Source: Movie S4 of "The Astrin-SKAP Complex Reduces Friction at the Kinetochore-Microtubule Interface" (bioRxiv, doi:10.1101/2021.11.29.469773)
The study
The authors deplete SKAP, part of the Astrin-SKAP complex at kinetochores, by RNAi in human Rpe1 cells. They use live imaging and laser ablation to ask what mechanical role it has where kinetochores attach to spindle microtubules.

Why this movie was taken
It is the SKAP-depleted example of the k-fiber ablation assay; Movie S3 is the control. In a metaphase cell, a laser cuts a k-fiber (the microtubule bundle attached to a kinetochore) near one kinetochore of a sister pair. Kinetochores (GFP-CenpA) and centrioles (centrin1-GFP) both appear in grey; centrioles mark the spindle pole. CenpA signal can also faintly label chromosome arms. Single panel, spinning disk confocal. The printed clock is in seconds, with ablation at time 0 marked by a yellow arrow. Frames were taken every 3 s before ablation and every 0.5 s after, so playback speed relative to real time changes at the cut. The clock runs from -108 to 99.5 s. Scale bar 10 µm.

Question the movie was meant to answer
After a k-fiber is cut in a cell lacking SKAP, how do the two sister kinetochores and the distance between them behave over time?

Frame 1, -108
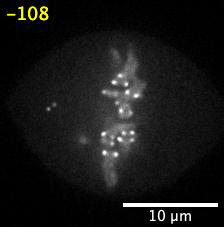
This is a human Rpe1 cell in metaphase, when sister chromatids are still joined and each sister's kinetochore holds a k-fiber running toward its own pole. CenpA spots, many of them in side-by-side pairs, sit in a band across the cell's middle, with fainter chromosome arms extending beyond them. A centrin1 doublet about 7 µm from this plate marks one spindle pole; the opposite pole is not evident, probably out of the focal plane. The microtubules themselves are unlabelled.

Normally, sister k-fibers pull in opposite directions and stretch the centromeric chromatin between them, while their tips at the kinetochore keep gaining and losing tubulin. The attachment must therefore grip the fiber yet let it slide. Astrin-SKAP is concentrated at mature attachments, and its depletion here asks whether it strengthens that grip or eases the sliding. Cutting one k-fiber should first let the centromere relax. In other mammalian spindles, dynein and NuMA then pull the new minus end of the stub poleward (PMC5706958), so the cut-side sister tows its partner; how readily the partner follows reports on resistance at the intact attachment.

For now the spindle is uncut. One clear pair near an end of the plate lies about 1.2 µm apart along the spindle axis, consistent with bioriented sisters under tension, though a single frame cannot measure force. Without SKAP, this cell has still aligned most visible chromosomes.

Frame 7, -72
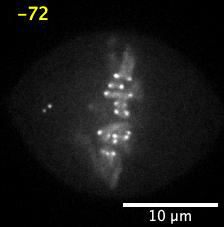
The spindle is still uncut, and its kinetochores remain held in a living steady state: individual pairs shift while the plate stays aligned. The visible pole and most of the plate moved together by about 0.4 µm in the direction of that pole, leaving pole-to-plate distance nearly unchanged. This is movement of the whole spindle, perhaps by cortical pulling on astral microtubules, or slight cell drift, and not k-fibers shortening.

Against that shared motion, sister spacing says more. A pair in the upper half of the plate stayed 1.2–1.3 µm apart. The pair near the lower end, about 1.2 µm apart earlier, narrowed to roughly 1 µm before a third, dimmer spot made its identity less clear. That could be a modest loss of tension or tilting out of the focal plane, which probably also explains kinetochores appearing and fading elsewhere. So without SKAP, sisters here still remain separated under what looks like opposing pull, setting the baseline for the cut.

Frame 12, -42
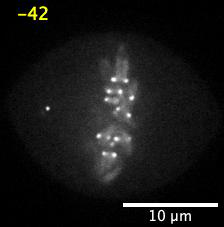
The uncut spindle still holds its chromosomes in a steady metaphase while it appears to roll or tilt slightly relative to the focal plane. One centriole of the visible pole fades almost completely by about -54 s while its partner stays bright, and kinetochores within the plate fade or emerge over the same interval. Centrioles don't vanish in seconds, so a depth change is the likely cause. Upper pairs also shift up to 0.6 µm along the plate toward its middle, but lower ones move less, so this isn't simple whole-cell drift.

Sister spacing changes little. One upper pair stays near 1.2 µm, while the topmost pair goes from about 1.4 to 1.3 µm, which tilt could explain. The pair near the lower end resolves into two clear spots about 1.1 µm apart, so its earlier narrowing was probably tilt or overlap rather than lost tension. These spacings are compatible with k-fibers still pulling sisters apart without SKAP, but they cannot reveal how much friction resists sliding at each attachment.

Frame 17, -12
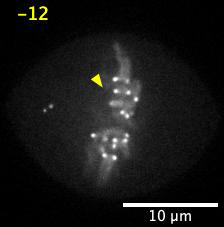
The spindle is still uncut, and individual chromosomes are moving within it in different directions, which implies that k-fibers are changing length although they are unlabelled. From about -36 s, the second pair from the top moves steadily away from the visible pole, by 0.8–0.9 µm. The pole and topmost pair each shift about 0.3–0.4 µm the same way, so the pair's own motion relative to the pole is about 0.4–0.5 µm (roughly 1 µm/min). The third pair's pole-facing sister travels about 0.7 µm alongside it. Meanwhile, a kinetochore in the lower half moves about 0.5 µm toward that pole. Opposite movements fit ordinary metaphase oscillation, with tubulin added at some kinetochore-bound tips and lost at others, so SKAP depletion has not locked these attachments.

The second pair widens from about 1.15 to 1.3–1.4 µm as it moves, and the lower pair stays near 1.1 µm. The faded centriole returns beside its partner, supporting the tilt explanation.

The arrow marks the planned cut: its tip lies about 1.3 µm poleward of the second pair's pole-facing kinetochore and points at it. That pair was already moving away from the pole before the cut, so later movement must be judged against this baseline.

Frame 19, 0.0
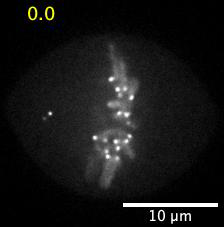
The cut has apparently removed poleward pull from one sister, and the stretched centromere has recoiled. The second pair from the top was still about 1.3 µm apart at -6 s and is about 0.8 µm apart at 0. The microtubules are unlabelled, so the severing is inferred, but the arrow did point at this pair's pole-facing side.

The whole spindle is also rotating slightly: the pole slides about 0.7 µm along the plate's axis, while upper chromosomes swing roughly 0.4–0.5 µm poleward and lower ones shift the other way. Against its neighbours' swing, the cut-side kinetochore moves about 0.2 µm away from the pole, whereas the far sister shifts about 0.3 µm toward it, much as they do. Most of the narrowing therefore probably comes from the detached side springing inward.

This reports elastic chromatin, not yet sliding at the intact attachment. A dim spot beside the pair and the topmost pair's lost far sister leave some doubt about identities.

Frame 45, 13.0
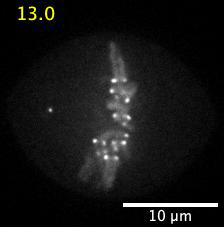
The severed side appears to regain poleward pull within seconds. The second pair stays slack, about 0.8–0.9 µm apart, until 5 s, then restretches in two bursts. The first reaches about 1.1 µm by 6–7 s, slackens back to 0.9 µm by 9.5 s, and a second burst from about 10.5 s brings it to about 1.25 µm by 13 s. Nearly all of this comes from the cut-side kinetochore, which advances at roughly 8 µm/min in each burst and ends about 0.6 µm nearer the visible pole, while the pole's distance along the spindle axis hardly changes. In other mammalian spindles, NuMA brings dynein to new k-fiber minus ends and the stub is pulled poleward (PMC5706958); that is probably happening here, though neither is labelled. The hesitation could be a capture that slips and then holds.

The far sister dims but stays traceable, and shifts only about 0.15 µm over the whole 13 s. The intact attachment therefore neither draws the pair away nor yet yields to the returning pull, as a resisting attachment would behave, although so short a pull may not have been enough to move it.

The fourth pair also widens, from about 0.8 to 1.4 µm. Its two spots already lay only 0.7 µm apart before the cut, so it did not recoil at 0 s and does not challenge the second pair as the target. Its far spot also elongates as another emerges beside it, so part of that widening may be overlap.

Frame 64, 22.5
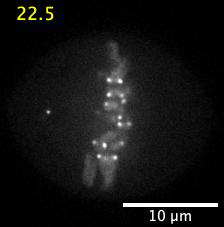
The cut pair is back under tension and then stalls, with its stretched centromere held between two sisters that stop moving within the spindle. The cut-side kinetochore's second burst ends at about 14.5 s, when spacing reaches about 1.4 µm, at or slightly above its value just before the cut. Spacing then holds at 1.3–1.4 µm to 22.5 s. This fits a severed stub mechanically reconnected to the spindle, probably by dynein and NuMA.

The far sister, dim at first, brightens again from 15 s without having changed place. Both sisters drift poleward from about 19 s, but the pole recedes about 0.2 µm and the topmost pair shifts about 0.5 µm in the same direction. Relative to the pole, the far sister has moved essentially nowhere since 13 s. Its attachment therefore holds against a restored pull for at least 8 s, as it would if sliding there met high resistance; a modest pull balanced by the intact k-fiber would look the same.

The spindle also seems to keep rolling through focus. The fourth pair fades by about 16–18 s as others appear nearby. The lower end's apparent 1.7 µm spacing is a substitution: the inner kinetochore fades while a more poleward one brightens. Neither change measures sliding or friction at SKAP-depleted attachments.

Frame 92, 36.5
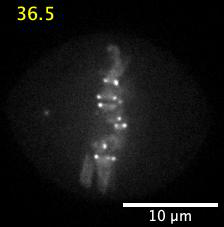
The cut-side sister is now being pulled toward the visible pole, and its far sister is being dragged after it. The cut-side kinetochore leads by 27 s and its partner moves clearly only afterward, more than 20 s after the cut side first advanced. Over the interval they move about 1.1 and 0.8 µm, whereas the pole shifts only about 0.2 µm the same way and the topmost pair 0.4 µm, so spindle drift explains only part of this. Relative to the pole, the leading sister averages about 4.5 µm/min and the trailing one about 3 µm/min. Spacing grows from about 1.4 to 1.7 µm, exceeding anything this pair reached before the cut (at most 1.5 µm).

Probably dynein pulls the reconnected stub, while the far sister must slide along its own k-fiber as that fiber lengthens by adding tubulin at the kinetochore. A lagging sister and overstretched centromere are what high friction at that SKAP-depleted attachment would produce, but a stronger leading pull would look similar. The third pair, just below, also moves poleward by roughly 0.6 µm on its pole-facing side, yet its spacing stays near 1.3 µm once both sisters are in focus. Ordinary k-fiber shortening could therefore supply some of the movement, but the overstretch is seen in the cut pair.

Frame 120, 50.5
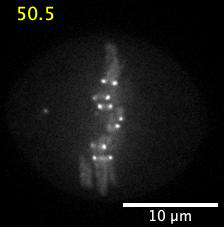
The second pair continues toward the visible pole, but now the far sister catches up and the overstretched centromere partly relaxes. The far kinetochore moves about 0.7 µm poleward at a fairly steady pace (roughly 3 µm/min). The cut-side sister pauses until about 39–41 s, then resumes, covering about 0.4 µm. Spacing therefore falls gradually from 1.7 to about 1.4 µm, close to the pre-cut stretch. The pole shifts only about 0.1 µm and the topmost pair 0.1–0.2 µm, so this is mostly chromosome movement within the spindle.

The far k-fiber is presumably lengthening by tubulin addition at its kinetochore. Without SKAP, that attachment can evidently yield: the earlier lag looks like slow sliding under load, not a locked grip. Stretched chromatin probably helped pull the trailing sister along.

A pair near the middle of the plate also moves 0.6–0.7 µm poleward, while the pole-facing sister of the next pair down stays nearly still. Neighbours thus move independently, and ordinary oscillation could explain the second pair's travel too.

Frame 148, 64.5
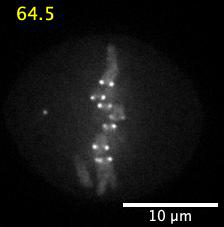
The second pair's poleward run is ending: the leading cut-side sister has nearly stopped, and the centromere is shortening as the far sister closes the gap. The cut-side kinetochore moves only about 0.2 µm, but its partner moves about 0.5 µm, mostly before 60 s, after which both barely advance. Spacing falls from about 1.4 to 1.1 µm, below the pre-cut 1.3 µm but not back to the slack 0.7–0.8 µm. The pole hardly moves along the spindle axis.

Pull on the leading sister has probably weakened, so stored stretch is spent drawing the far sister along its lengthening k-fiber. Sliding that slows as stretch dissipates suits a frictional SKAP-depleted attachment, but doesn't measure its friction.

Tilt or shared chromosome motion may contribute, since the topmost pair also narrows, from about 1.2 to 1.0 µm. Yet a lower pair widens slightly while moving away from the pole, so chromosomes still oscillate independently. At the lower end, the inner kinetochore reappears as the more poleward signal fades, supporting the earlier substitution reading.

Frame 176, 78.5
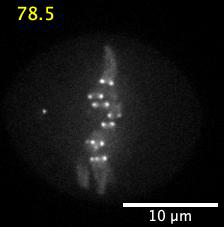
The second pair resumes a weak poleward run, with each sister's attachment still able to slide. The cut-side kinetochore holds until about 67 s, then moves roughly 0.3 µm toward the visible pole by 74 s. Its far sister follows mainly after 71.5 s, by about 0.2 µm. Spacing rises from 1.1 to about 1.2 µm, so some stretch returns; my earlier "ending" was only a pause.

The next pair down now shows a similar pattern. Its pole-facing sister moves about 0.5 µm poleward, its partner lags at 0.3 µm, and spacing grows from about 1.0 to 1.3 µm. If this pair was uncut, a leading sister, a lagging partner and a stretched centromere need no ablation, which weakens them as signs of stub pulling or abnormal friction.

Far-side kinetochores at the lower end also move about 0.5 µm poleward while the topmost pair barely moves, suggesting slight plate rotation. The centriole dims and recovers as dim spots emerge there, so continued tilt makes those spacings unreliable.

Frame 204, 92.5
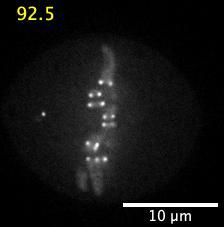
The second pair has stopped travelling poleward, and its centromere is slackening again. The cut-side sister stays almost stationary while its far sister creeps about 0.2 µm toward it. Spacing falls gradually from about 1.2 to 0.9 µm, close to the 0.7–0.8 µm seen just after the cut, but without that abrupt recoil. Pull on the cut-side sister has probably weakened, so its apparent mechanical reconnection hasn't kept the pair stretched. The last resumed run was therefore only a brief nudge.

The next pair down stays stretched at about 1.3 µm as both sisters move about 0.5 µm poleward, fastest before 88 s. Its far k-fiber must be yielding steadily, presumably lengthening at the kinetochore, so SKAP-depleted attachments can slide without a growing lag. Uniform tilt would not shorten only one of these neighbours, though local rotation might.

Several other kinetochores also move about 0.5 µm poleward while the topmost pair barely shifts. Three distinct spots at the lower end support the earlier substitution reading.

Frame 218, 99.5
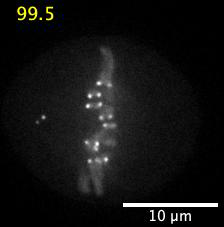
The second pair has settled into a low-tension state and hardly moves within the spindle. Its sisters stay about 0.9–1.0 µm apart, and their roughly 0.1 µm poleward shift is no more than the slight spindle rotation can explain: the pole slides about 0.35 µm along the plate's axis while the top of the plate swings poleward and the lower end swings away.

Attachments elsewhere still slide. A mid-plate pair moves about 0.3 µm poleward while its neighbour shifts about 0.1 µm the other way, which rotation cannot explain. The next pair down from the second keeps its 1.3 µm stretch.

If the second pair was the one cut, its centromere recoiled at once, stayed slack for seconds, then restretched beyond its starting spacing before gradually relaxing without stable recovery by 99.5 s. The lagging far sister is compatible with increased friction without SKAP, but similar behaviour in a neighbouring pair means this cell alone cannot establish it; the control is needed.

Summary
In metaphase, opposing k-fibers stretch the centromere joining sister kinetochores, while each attachment holds its fiber yet slides as the tip gains or loses tubulin. Without SKAP, this Rpe1 spindle kept its visible chromosomes largely aligned. From -108 to -12 s most measurable pairs stayed about 1.1–1.5 µm apart, and individual kinetochores moved in both directions, so attachments could still slide.

At 0 s the second pair from the top, at which the arrow points, narrowed from 1.3 to 0.8 µm, as elastic chromatin does when one pull is lost. It stayed slack until about 5 s. The cut-side sister then moved back toward the visible pole in two bursts, probably because dynein pulled the severed stub, and the pair was stretched to about 1.4 µm by 14.5 s. The far sister held its place relative to the pole until about 27 s, then trailed as spacing reached 1.7 µm near 36 s. It caught up by 64.5 s, spacing fell to 1.1 µm, and after a weak second run the pair settled at 0.9–1.0 µm by 99.5 s.

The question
The movie answers this for one pair. Its sisters sprang together between -6 and 0 s, mostly through movement of the cut-side kinetochore, and stayed 0.8–0.9 µm apart to 5 s. The cut-side sister then led toward its pole. The far sister barely moved until about 27 s, more than 20 s after the cut side first advanced. From 22.5 to 36.5 s the leading sister averaged about 4.5 µm/min relative to the pole and the trailing one about 3 µm/min, so the centromere stretched to 1.7 µm, beyond its pre-cut range, before the far sister closed the gap.

In the control cell (Movie S3), the cut pair recoiled from about 1.3–1.4 to 0.9–1.0 µm and also restretched only after about 12 s, so a slack pause is not special to SKAP loss. There, both sisters then moved poleward nearly together, 1.0–1.2 µm apart during the first run, and spacing later peaked near 1.4 µm without clearly exceeding its pre-cut value. The lag and overstretch here therefore suggest that the intact attachment slides less easily without SKAP. One cell of each kind, unlabelled microtubules, spindle tilt and shared chromosome motion prevent a firm conclusion.

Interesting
1. The cut pair stretched beyond its pre-cut spacing (1.7 µm near 36 s, at most 1.5 µm before), unlike the control pair. Dynein pulling the stub against a resisting far attachment could explain this, but so could an unusually strong pull. Confidence is moderate. Label tubulin and NuMA, then repeat the cuts with NuMA depleted.

2. The third pair, just below, sometimes moved with the cut pair: both went about 0.7–0.9 µm away from the pole before the cut, and its pole-facing sister went about 0.6 µm poleward during the cut pair's long run. From 64.5 to 92.5 s it moved another 1 µm poleward while the cut pair slowed and then stopped. Neighbouring k-fibers may be loosely coupled, perhaps through crosslinking microtubules, or both may simply oscillate. Confidence is low. Correlate neighbours' motion in many cells with real and sham cuts, with and without PRC1.

3. Upper chromosomes drew nearer the visible pole between -12 and 99.5 s: about 0.9 µm for the topmost pair and 1.9–2.3 µm for the second pair's sisters, along the spindle axis. The plate may have become off-centre, but tilt would also shorten the apparent distance. The approach is clear, its cause uncertain. Track both poles in three dimensions in cut and uncut cells.

